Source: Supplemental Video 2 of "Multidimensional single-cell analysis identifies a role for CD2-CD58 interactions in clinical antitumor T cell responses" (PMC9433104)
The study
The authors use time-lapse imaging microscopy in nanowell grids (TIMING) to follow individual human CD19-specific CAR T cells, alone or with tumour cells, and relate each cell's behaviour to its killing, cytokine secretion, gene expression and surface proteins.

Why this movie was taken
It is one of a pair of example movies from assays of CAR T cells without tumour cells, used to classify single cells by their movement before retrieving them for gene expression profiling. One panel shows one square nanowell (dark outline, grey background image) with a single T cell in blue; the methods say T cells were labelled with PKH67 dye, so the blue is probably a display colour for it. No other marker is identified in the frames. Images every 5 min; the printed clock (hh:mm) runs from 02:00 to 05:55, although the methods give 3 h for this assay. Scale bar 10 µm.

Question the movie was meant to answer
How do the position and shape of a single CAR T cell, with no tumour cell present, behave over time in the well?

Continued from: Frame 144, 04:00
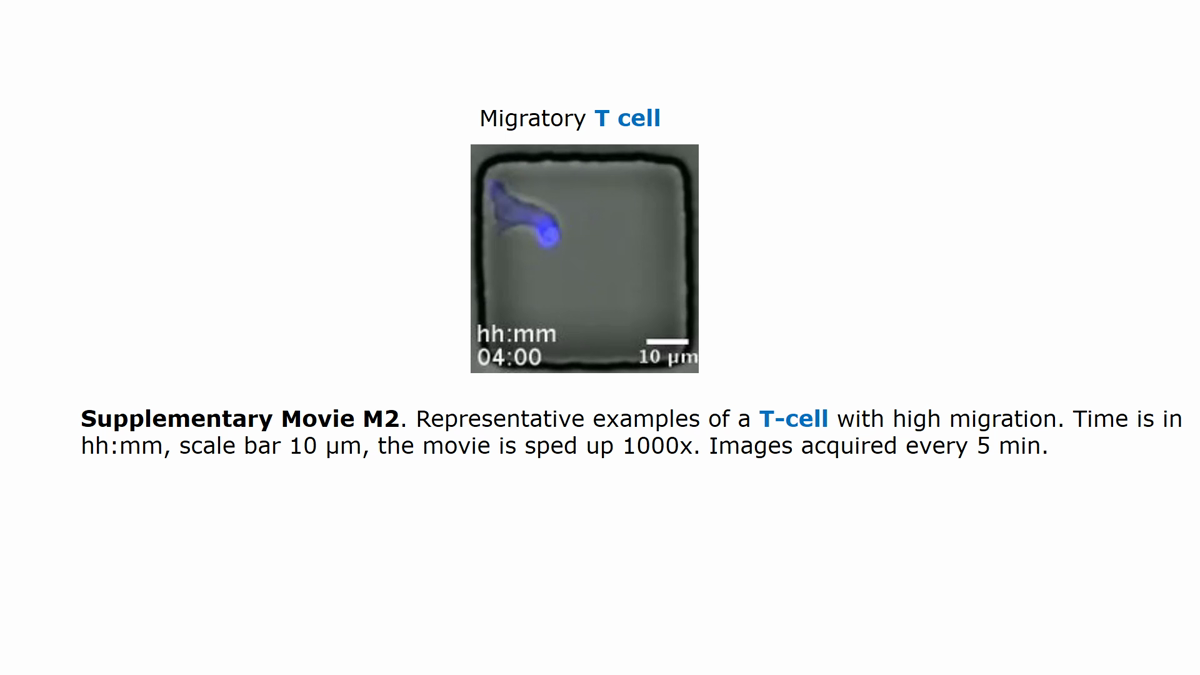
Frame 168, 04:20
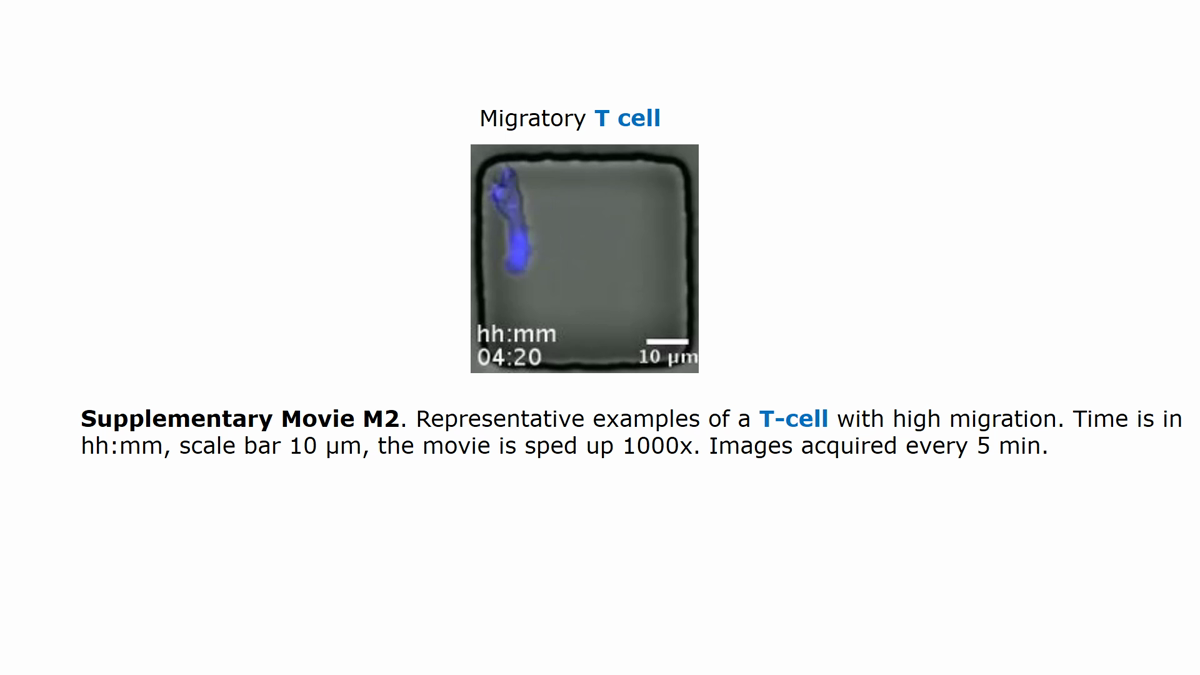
The T cell stalls in the well corner but stays polarised, unlike the earlier pause when it rounded up. By 04:05 the fork at the side wall has collapsed into one blunt front, so neither branch has clearly won. By 04:10 that front has moved about 4–5 µm into the corner and rounded into a bulge, which barely shifts by 04:15. The two walls probably block its advance while actin keeps reshaping it: by 04:20 it is lobed and ruffled again, with one lobe close to the adjoining wall.

The labelled knob meanwhile draws out into a tail about 10 µm long. It kinks at 04:05, and its tip swings roughly 16 µm by 04:10. By 04:20 the tail has slid another 7–8 µm, stretching the cell to about 25 µm, its longest so far. A loosely attached uropod still fits, but such movement behind a stalled front shows that the rear is not simply towed, as I suggested earlier. Myosin-driven bending is one possible cause; local flow or an incipient polarity reversal are others.

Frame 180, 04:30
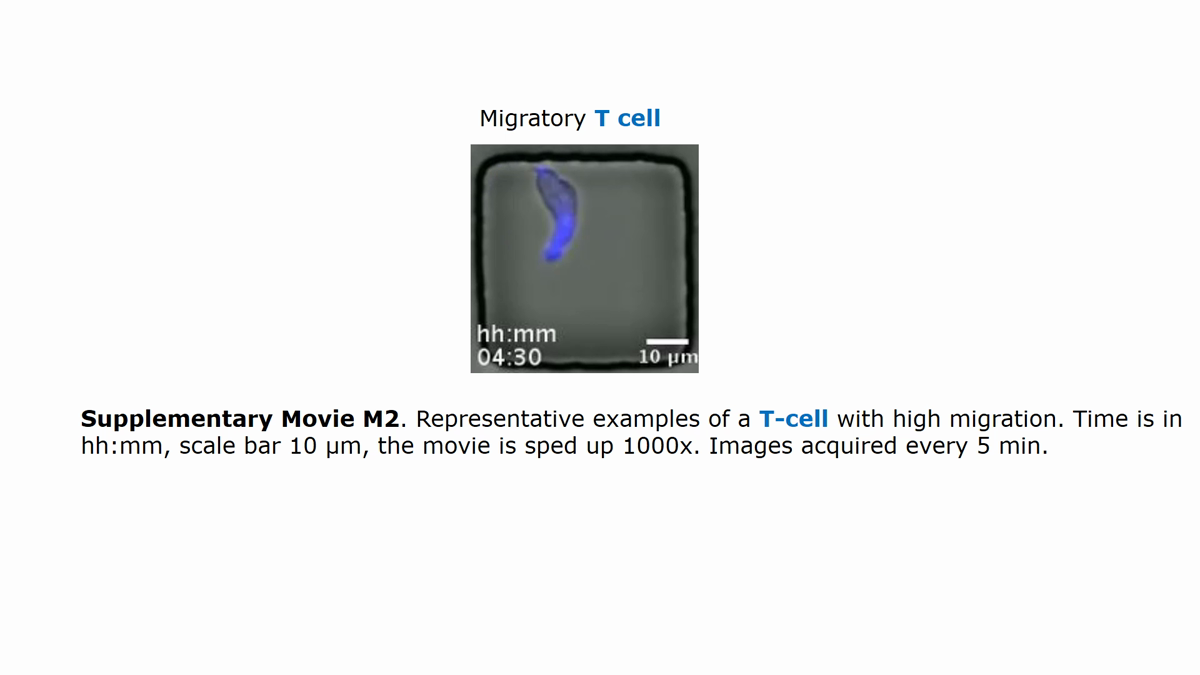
The T cell escapes the corner by rebuilding its front on the open side, and its rear follows. By 04:25 the lobes in the corner are gone and a single dim front reaches about 14 µm along the adjoining wall, away from the side wall, while the labelled tail shifts only about 3 µm, leaving a sharp elbow. As in earlier turns, actin growth probably reset the direction first, with one new protrusion replacing the blocked lobes.

The heading does not hold. By 04:30 the front tip has swung roughly 90°, pointing into the adjoining wall and slightly back toward the corner, while the tail moves another 6 µm or so away from the side wall. The cell is now a crescent about 20 µm long, shifted sideways. The small labelled tip near the wall may be a new probe, or a remnant, with the convex side about to lead.

Because concentrated label stays at the tail, a polarity reversal, which I considered at 04:20, looks less likely.

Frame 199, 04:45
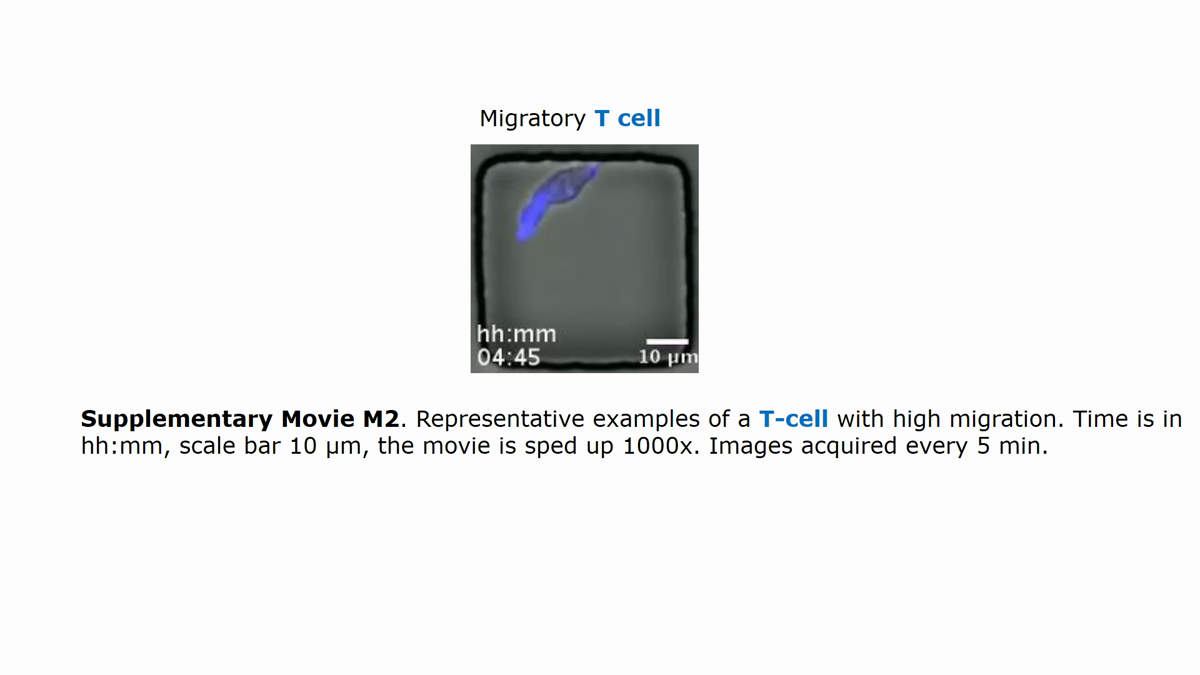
The T cell is drawn back to the corner, then turns out of it again, all without losing polarity. By 04:35 the front has left the adjoining wall and bent about 45° toward the side wall, behind a narrow waist. By 04:40 its tip has reached about 8 µm into the corner while the labelled tail shifts only 1–2 µm, so the cell stretches to about 25 µm.

By 04:45 the heading has changed by roughly 90°: the front lies along the adjoining wall on the open side, and the tail has swung about 11 µm the other way, toward the side wall. At 04:40 a small labelled spot marked the flank that now leads, so a side protrusion probably replaced the corner front, though its growth is unseen. The counter-swinging tail again fits a loosely attached uropod, levered round as the body pivots.

The convex side did not take the lead, as I suggested at 04:30, and that escape was only temporary.

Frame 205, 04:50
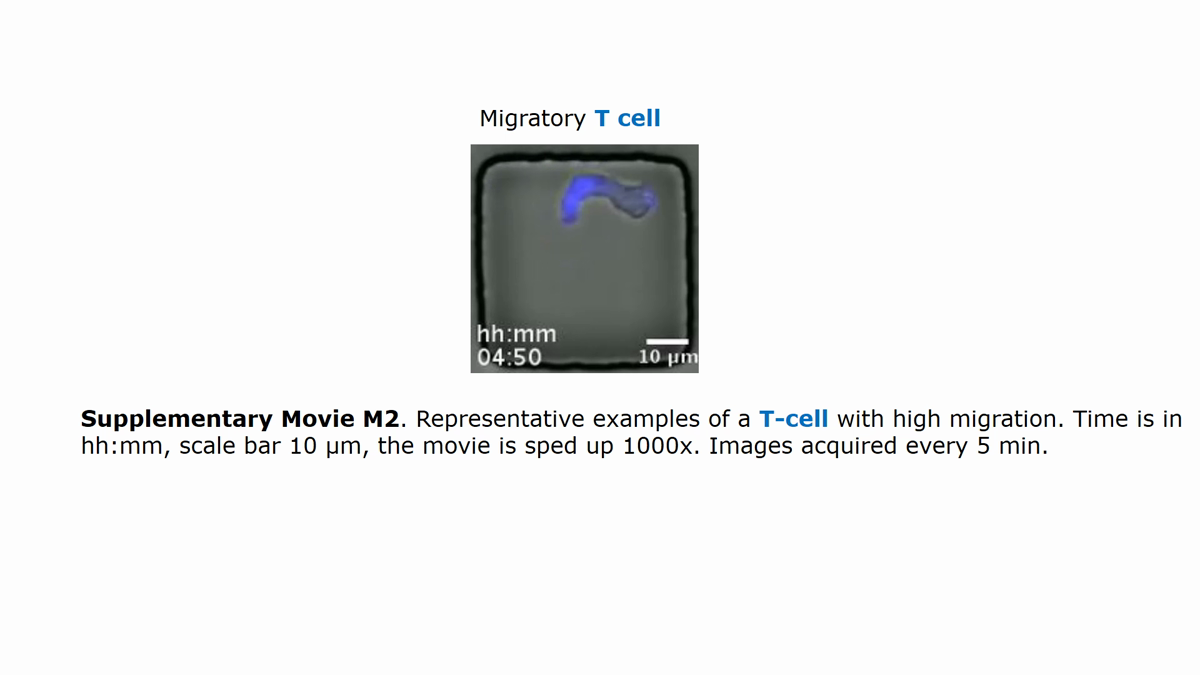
The T cell breaks away from the corner in one of its longest strides and heads toward the opposite side of the well. Its front tip advances about 16 µm in 5 min, its labelled tail about 12 µm and the cell as a whole about 12–13 µm, at least 2.5 µm/min, so this is true translocation as well as stretching. It is about as fast as the strides ending at 02:30, 02:35 and 03:15. At 04:45 the front touched the adjoining wall; it has now turned about 60° away from it and points across the well, 6 µm or so short of the far side wall. The wall probably deflected the front, with actin growth continuing on the free flank.

The tail still points along roughly the old heading, so the arched cell partly records the turn, as a rear following its front would. That again fits protrusion leading and myosin contraction drawing up the rear. The arched labelled region has lengthened from about 11 to 16 µm, probably because the front is outrunning the rear and drawing the mid-body out. A thin labelled rim now marks the leading tip, possibly folded membrane.

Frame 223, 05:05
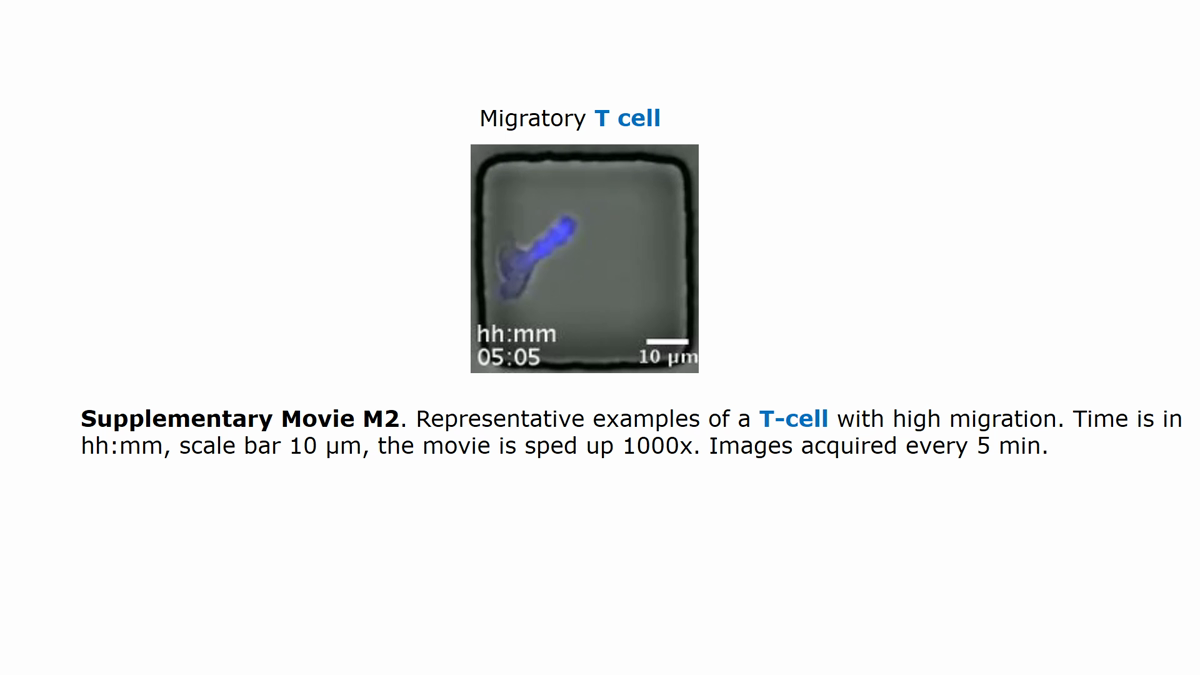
The T cell abandons its run across the well, partly loses polarity and rebuilds a front facing back toward the side wall it had left. By 04:55 the front has pulled back about 9 µm, leaving a compact body 10–11 µm wide with label over most of it and a short knob still on its former rear side. As in the 02:55 collapse, contraction probably outpaced protrusion. The far wall may have triggered it, but no contact was seen.

By 05:00 a dim, two-pronged front has emerged on roughly the side where the knob had been, while concentrated label lies where the rounded body was. This is the best candidate yet for a true polarity reversal, though a knob swinging round the body could look the same. Crawling then resumes: by 05:05 the labelled rear has advanced about 10 µm and the cell as a whole about 13 µm, some 2.6 µm/min at minimum and as fast as its earlier long strides. The front spreads along the side wall, and the rear is drawn into a straight tail, probably by traction ahead and myosin squeezing behind.

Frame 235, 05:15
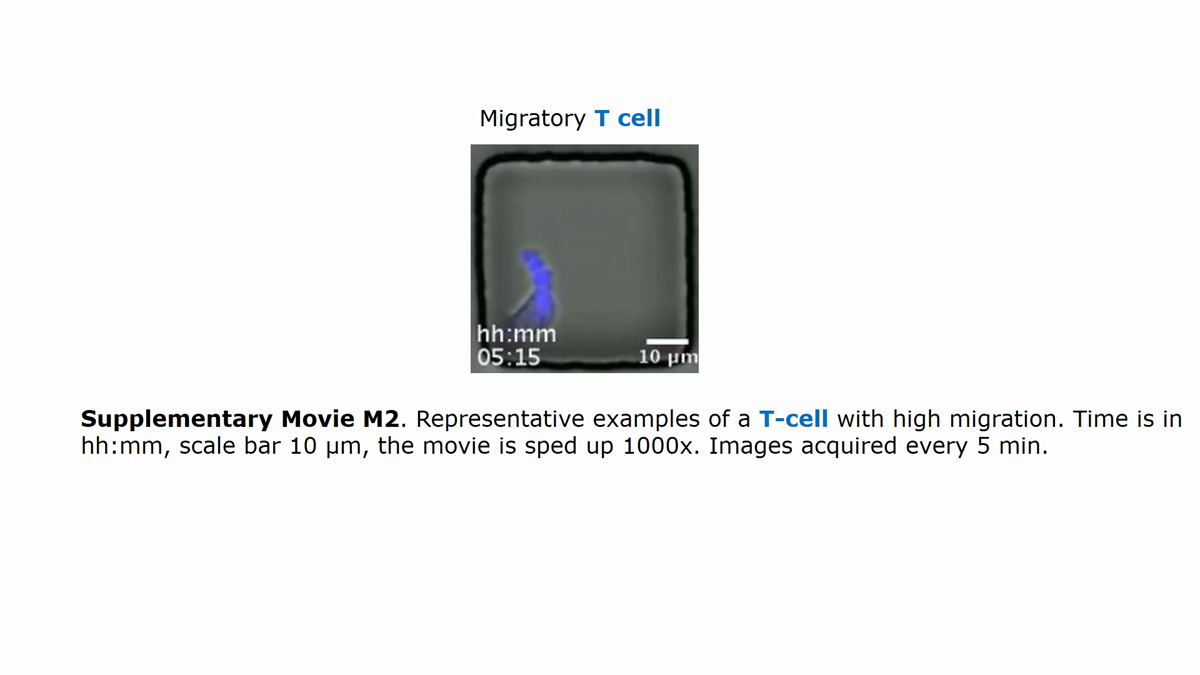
The T cell settles its forked front, draws up its rear, then pivots toward a well corner without rounding up. By 05:10 the prong lying back along the side wall is gone and one dim, lobed front remains. Its tip advances only about 2 µm while the labelled tail closes up by about 5 µm, as expected if myosin contracts the rear while protrusion slows. The wall close ahead may have slowed it.

By 05:15 the labelled region has swung roughly 60° and stretched to about 17 µm. Its tip shifts some 11 µm toward the side wall, while the leading end moves the other way into the corner, so the cell as a whole travels only about 6 µm. A dim, thin sheet, probably the actin-rich front, fans toward the corner, though the printed clock hides its edge. Concentrated label now runs along one whole flank and well forward, so here it does not mark the uropod alone; it may also follow the thicker cell body beside a thin sheet.

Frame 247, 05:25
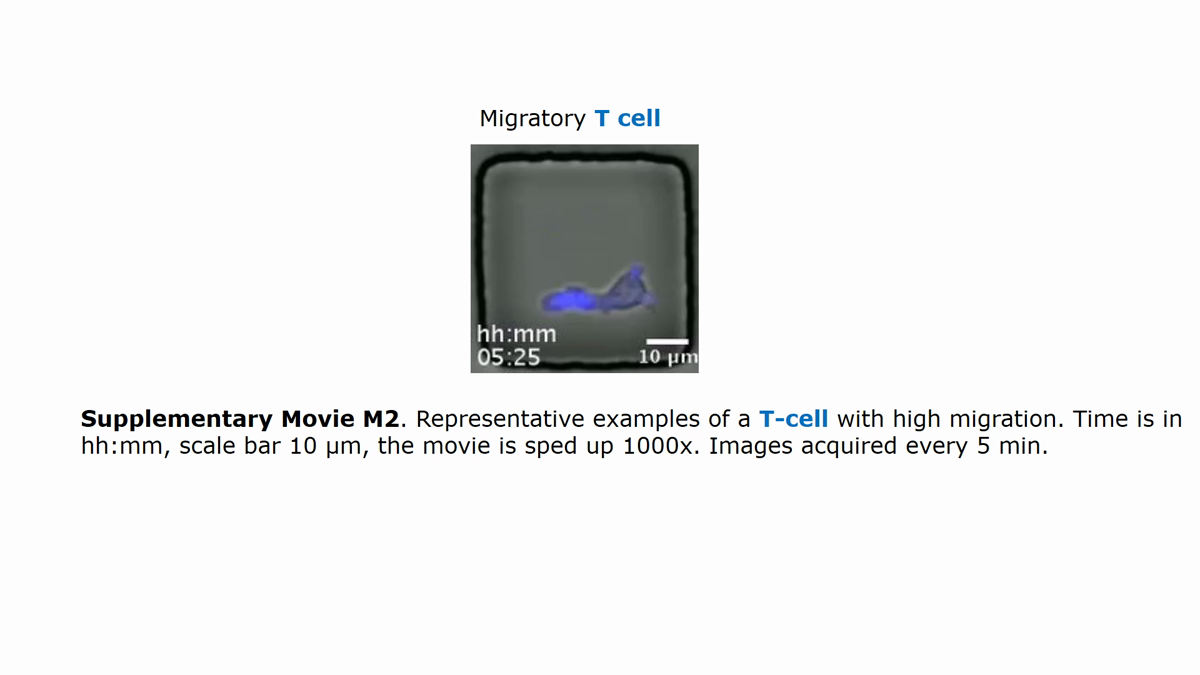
The T cell gives up the corner, builds a new front on its opposite flank and crosses the well without rounding up. By 05:20 the thin sheet facing the corner is no longer visible, and a broad, dim front reaches about 13 µm from the flank where label lay at 05:15. The tail moves only about 5 µm and keeps roughly its old axis, so the cell is elbowed. Actin growth has probably shifted away from the confined side, although retraction of the sheet and growth of the new front are unseen.

By 05:25 the front tip has advanced another 12 µm and the tail about 9 µm, straightening into line: again the front turns first, and myosin contraction probably helps bring the rear along. Concentrated label is once more confined mainly to the rear, which restores the uropod reading after 05:15. The front has forked about 6 µm short of the far side wall, with no visible contact, so splitting does not seem to need a wall.

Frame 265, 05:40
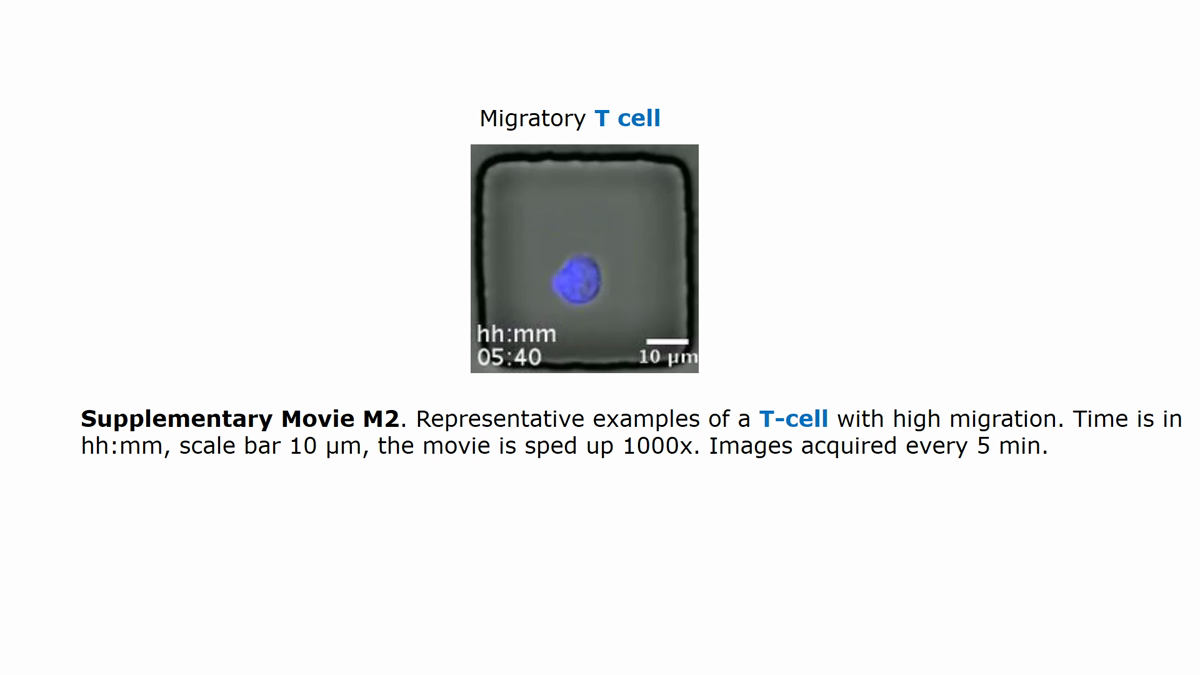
The T cell first settles its fork, then stalls and rounds up in open space. By 05:30 the prong nearer the side wall is gone and the cell has stretched to about 28 µm along the interior-facing prong, while the labelled tail tip shifts only about 3 µm. By 05:35 the front has drawn back a few micrometres into a blunt, lobed end, yet the tail tip has swung about 9 µm sideways. This again fits a loosely attached uropod moving without forward travel, bent perhaps by myosin contraction.

By 05:40 both ends have been withdrawn, the front further than the rear, into a body about 11–12 µm wide near the former mid-body. Label covers most of it, probably because the folded-in rear and dim front now overlap, and a short bump persists on the old rear side, so polarity may not be fully erased. Protrusion probably failed while contraction continued.

In each of these images the front stayed about 12 µm or more from any wall, and even the tail came no nearer than about 9 µm. That weakens my suggestion that walls triggered the earlier collapses; spontaneous pausing seems likelier.

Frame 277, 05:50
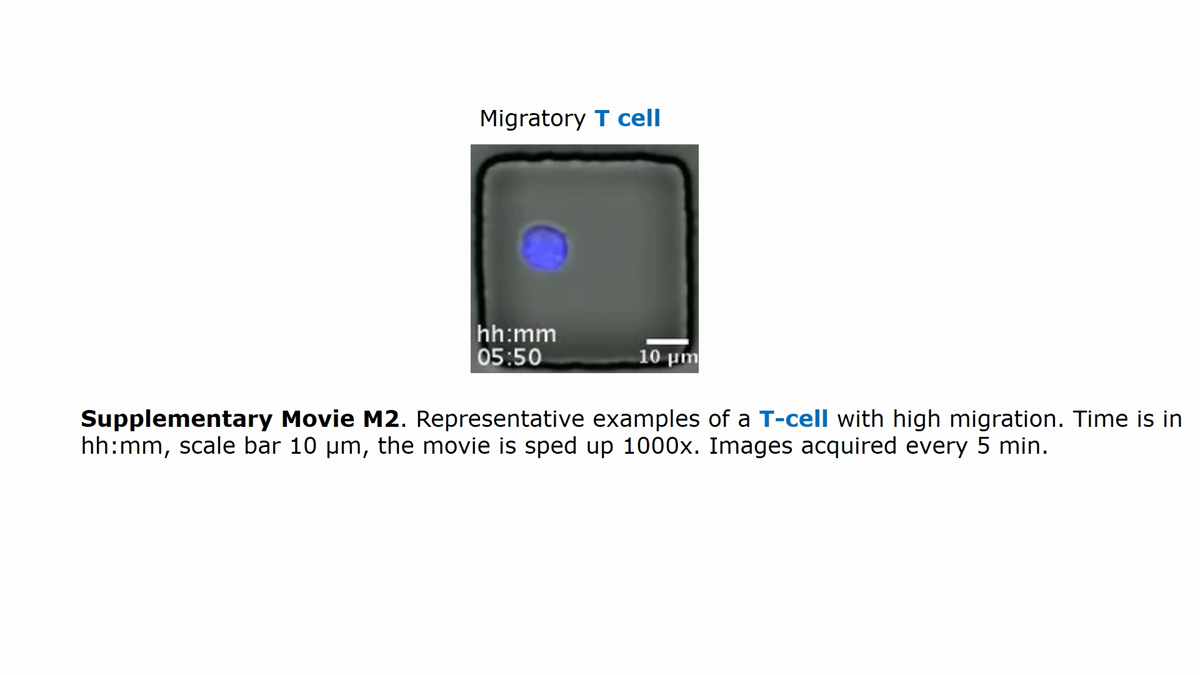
The T cell completes its rounding and loses its last visible rear, yet it does not stay put. By 05:45 the bump on the old rear side has gone and the body, still about 11 µm wide, has shifted only 2–3 µm. By 05:50 it has moved another 9 µm or so, about 1.7 µm/min, obliquely back toward the side its rear had faced. It is still round, with no distinct front or knob.

A dim rim about 2 µm wide at 05:45 lies roughly on the side toward which the cell then moves, and at 05:50 a similar dim band lies on the flank facing the adjoining wall. A small actin-rich protrusion or bleb may therefore have started this step. The cell could also have polarised and rounded up again between images; T cells can switch from a stable lamellipodium and uropod to bleb-based movement with frequent turning (PMC2808253). Passive displacement of a loosely attached cell remains possible, and this shift reopens it for the early rounded movements, which I had discounted at 03:15. My "spontaneous pausing" at 05:40 now fits loss of polarity better than arrest of movement.

